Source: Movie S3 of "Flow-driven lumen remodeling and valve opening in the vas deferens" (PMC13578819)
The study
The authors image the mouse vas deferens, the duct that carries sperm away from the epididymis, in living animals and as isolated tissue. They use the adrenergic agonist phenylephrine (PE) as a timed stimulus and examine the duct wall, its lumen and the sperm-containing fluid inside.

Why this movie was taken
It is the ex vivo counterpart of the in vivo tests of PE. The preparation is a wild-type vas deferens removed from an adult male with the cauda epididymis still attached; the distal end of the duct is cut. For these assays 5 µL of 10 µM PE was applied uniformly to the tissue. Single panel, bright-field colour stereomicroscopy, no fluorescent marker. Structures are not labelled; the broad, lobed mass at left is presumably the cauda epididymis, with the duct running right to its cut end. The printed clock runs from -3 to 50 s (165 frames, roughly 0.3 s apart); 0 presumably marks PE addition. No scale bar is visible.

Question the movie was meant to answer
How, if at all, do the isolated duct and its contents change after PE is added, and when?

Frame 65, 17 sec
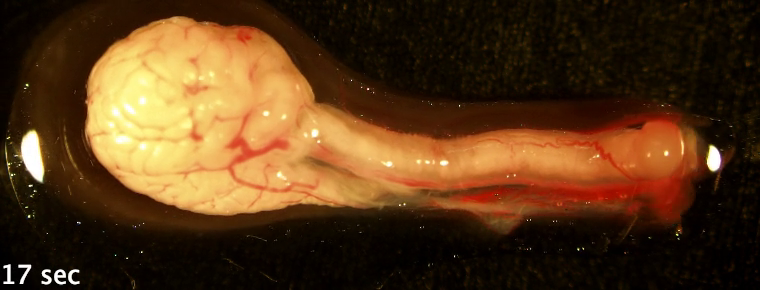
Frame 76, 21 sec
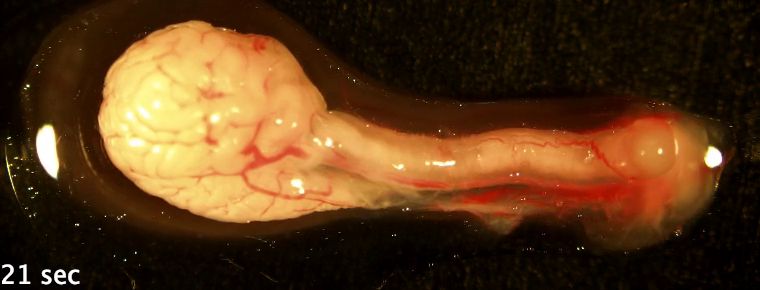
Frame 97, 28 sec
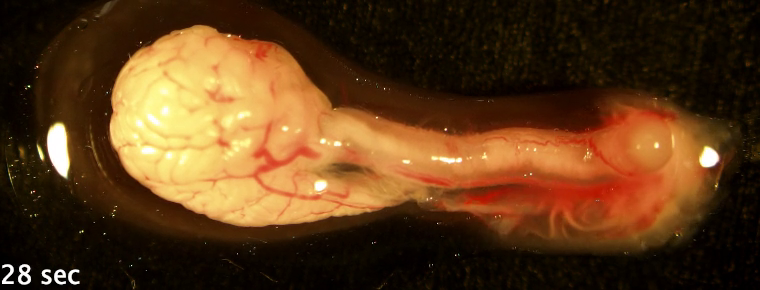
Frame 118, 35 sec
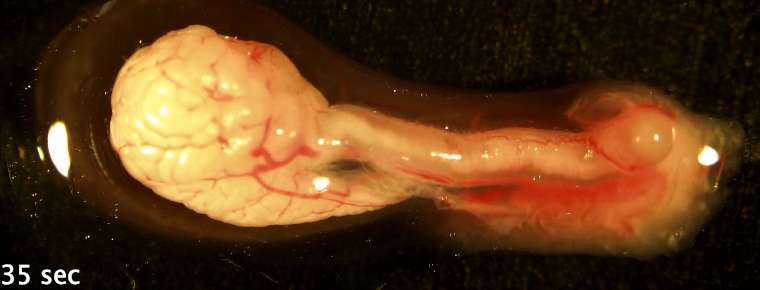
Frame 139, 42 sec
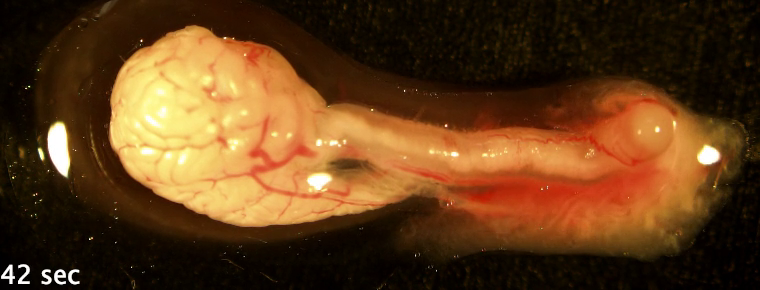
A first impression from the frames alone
Wild-type contents leave as a dispersing, curling cloud, not a shape-keeping column. Seen: the pale material first appears as a haze at about 17 s. It then fans out, draws into strands, spreads back along the duct, and ends as a mottled cloud with no coherent cord of visible material. Earlier notes record that in the study's Pih1d3-knockout preparation a dense pale column leaves the cut end and keeps its shape. Established: Pih1d3 loss disrupts axonemal dynein preassembly, so those sperm are immotile. Inference: collective sperm motility may keep the luminal contents fluid, so that the same contraction yields a dispersing outflow in wild type and a plug in the mutant. Rivals are different luminal filling, sperm concentration, amount of bath liquid, or dilution of the wild-type fluid by blood and added drug solution. One wild-type movie cannot separate these.

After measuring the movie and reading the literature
Normal duct releases cloud; mutant duct compact lobe
When a drug makes the cut sperm duct squeeze, the one normal duct filmed releases a spreading, streaky cloud and the one duct filmed with non-swimming sperm extrudes a compact, opaque lobe, but the two preparations differ in other ways and swimming has not been tested as the cause.

The vas deferens stores dense sperm and expels them when its muscle shortens. The source paper triggers this with phenylephrine and uses Pih1d3-knockout males, whose sperm cannot swim, to argue that muscle drives transport. The first reader proposed that the contents leave in a different form: a cloud in wild type, a shape-keeping column in the mutant.

What speaks against the strong version comes first. There is one cut-end movie per genotype. When patches are followed over equal distances, neighbours separate about as much in the knockout lobe as in most of the wild-type cloud, and texture persistence overlaps. The knockout material is therefore not shown to be stiffer; it deforms as it grows. No test of motility as a cause can be run on these files.

What is seen still differs. In wild type (1 of 1) blood starts spreading at the cut end at frames 62-63 and pale material appears at 64-65, about 17 s. It spreads from about 1,000 to 30,000 newly lit pixels, stays ragged (solidity about 0.5), curls, and creeps back along the duct, while the wall control stays still. In the knockout (1 of 1) a single opaque lobe grows seven-fold, becomes more compact, and is about as bright as the duct; blood beside it hardly moves. Beside the wild-type outlet, however, brightness reaches 0.87-0.89 of the duct, so the wild-type material need not be thin when it leaves.

The most economical reading, untested, is preparation. The wild-type duct was cut further from the epididymis (by eye), where the paper describes a narrowing, collapsing lumen, whereas the proximal lumen is wide and packed. Its contents also enter liquid that is already moving. Cut position and film volume are not given.

Motility remains possible. Sperm swirl in the unstimulated proximal wild-type lumen, and dense semen is treated as an active fluid (PMC5095218). But distal wild-type sperm are reported motionless before stimulation, and differently packed knockout contents would look the same.

The paper reports outflow in both genotypes and equal shortening; the passages I read do not mention its form. The figure images of the main paper were not available, only legends, and the original Pih1d3 mouse paper could not be opened. Nine searches found no such comparison. I keep a difference in outline and spread between two movies, and give the motility explanation about 20%.

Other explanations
Shares are for the main cause.
1. Motility keeps the contents fluid, about 20%. For: the stated biological difference is immotile sperm; sperm swirl in the unstimulated proximal wild-type lumen; pusher suspensions are predicted to have lowered viscosity (cited in PMC5095218). Against: n=1 per genotype; internal deformation per distance overlaps between the two; wild-type sperm in the narrow distal lumen are reported motionless before PE; no sperm resolved in either outflow.
2. Knockout contents differ for another reason (packing, stagnation, concentration), about 12%. For: lobe as bright as the duct. Against: nothing in the paper measures it. These files cannot separate it from rival 1.
3. Wild-type cloud is only blood or tissue fluid, <3%. For: blood comes first (62-63). Against: later material is yellow-pale like the duct contents; red excess falls from 93 (frame 63) to 58 (165).
4. Swimming itself stirs the cloud, about 3%. For: motion lasts to frame 160. Against: it is highly aligned (0.93-0.98), as expected of bulk outflow, and outflow continues.
5. Knockout lobe is everted tissue, <3%. For: as wide as most of the duct. Against: 7-fold growth, granular surface, no vessels seen; not resolved.

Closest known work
Nearest: PMC13578819 (source, opened). Same: both genotypes expel contents on PE, equal shortening. Left as new: only that the outflow looks different in the one movie of each.
PMC5095218 (opened, passages): concentrated ram semen moves collectively, with dilution dependence; cites lowered apparent viscosity for pusher suspensions. Same: motility as a source of active-fluid behaviour. Differs: ejaculated ram semen in a chip, no mutant, no extrusion.
PMC11278975 (opened, passages): review of epididymal luminal flow from the same group; no comparison of outflow form in the passages found.
PMC7909641 (opened, passages): human dynein preassembly mutations and immotile sperm; nothing on fluid consistency in the passages found.
PMC10601634 (opened by keyword, no match): PIH1D3-knockout rat.
PMC3897177 (original Pih1d3 mouse paper): could not be opened, not in the open collection, so a description there is not excluded.
PMC5908526: search abstract only, models of sperm suspensions.
Nine searches returned no such comparison.

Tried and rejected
First knockout intensity readings used wrong coordinates; redone. First wild-type mask included duct brightening; replaced. Single-patch tracks beyond about 1 s in wild type, and the knockout track to frame 1486, jump to or sit on the search limit and are not used; the knockout correlation of 0.94 to frame 1399 is not evidence for stiffness because wild-type correlations are similar. A first version of the deformation test returned nothing; the faster version is a check. Blood as a passive tracer for sperm stirring rejected: it lies nearer the tissue. Knockout times in seconds rejected: no clock. Brightness as a measure of sperm concentration rejected: film depth is unknown.

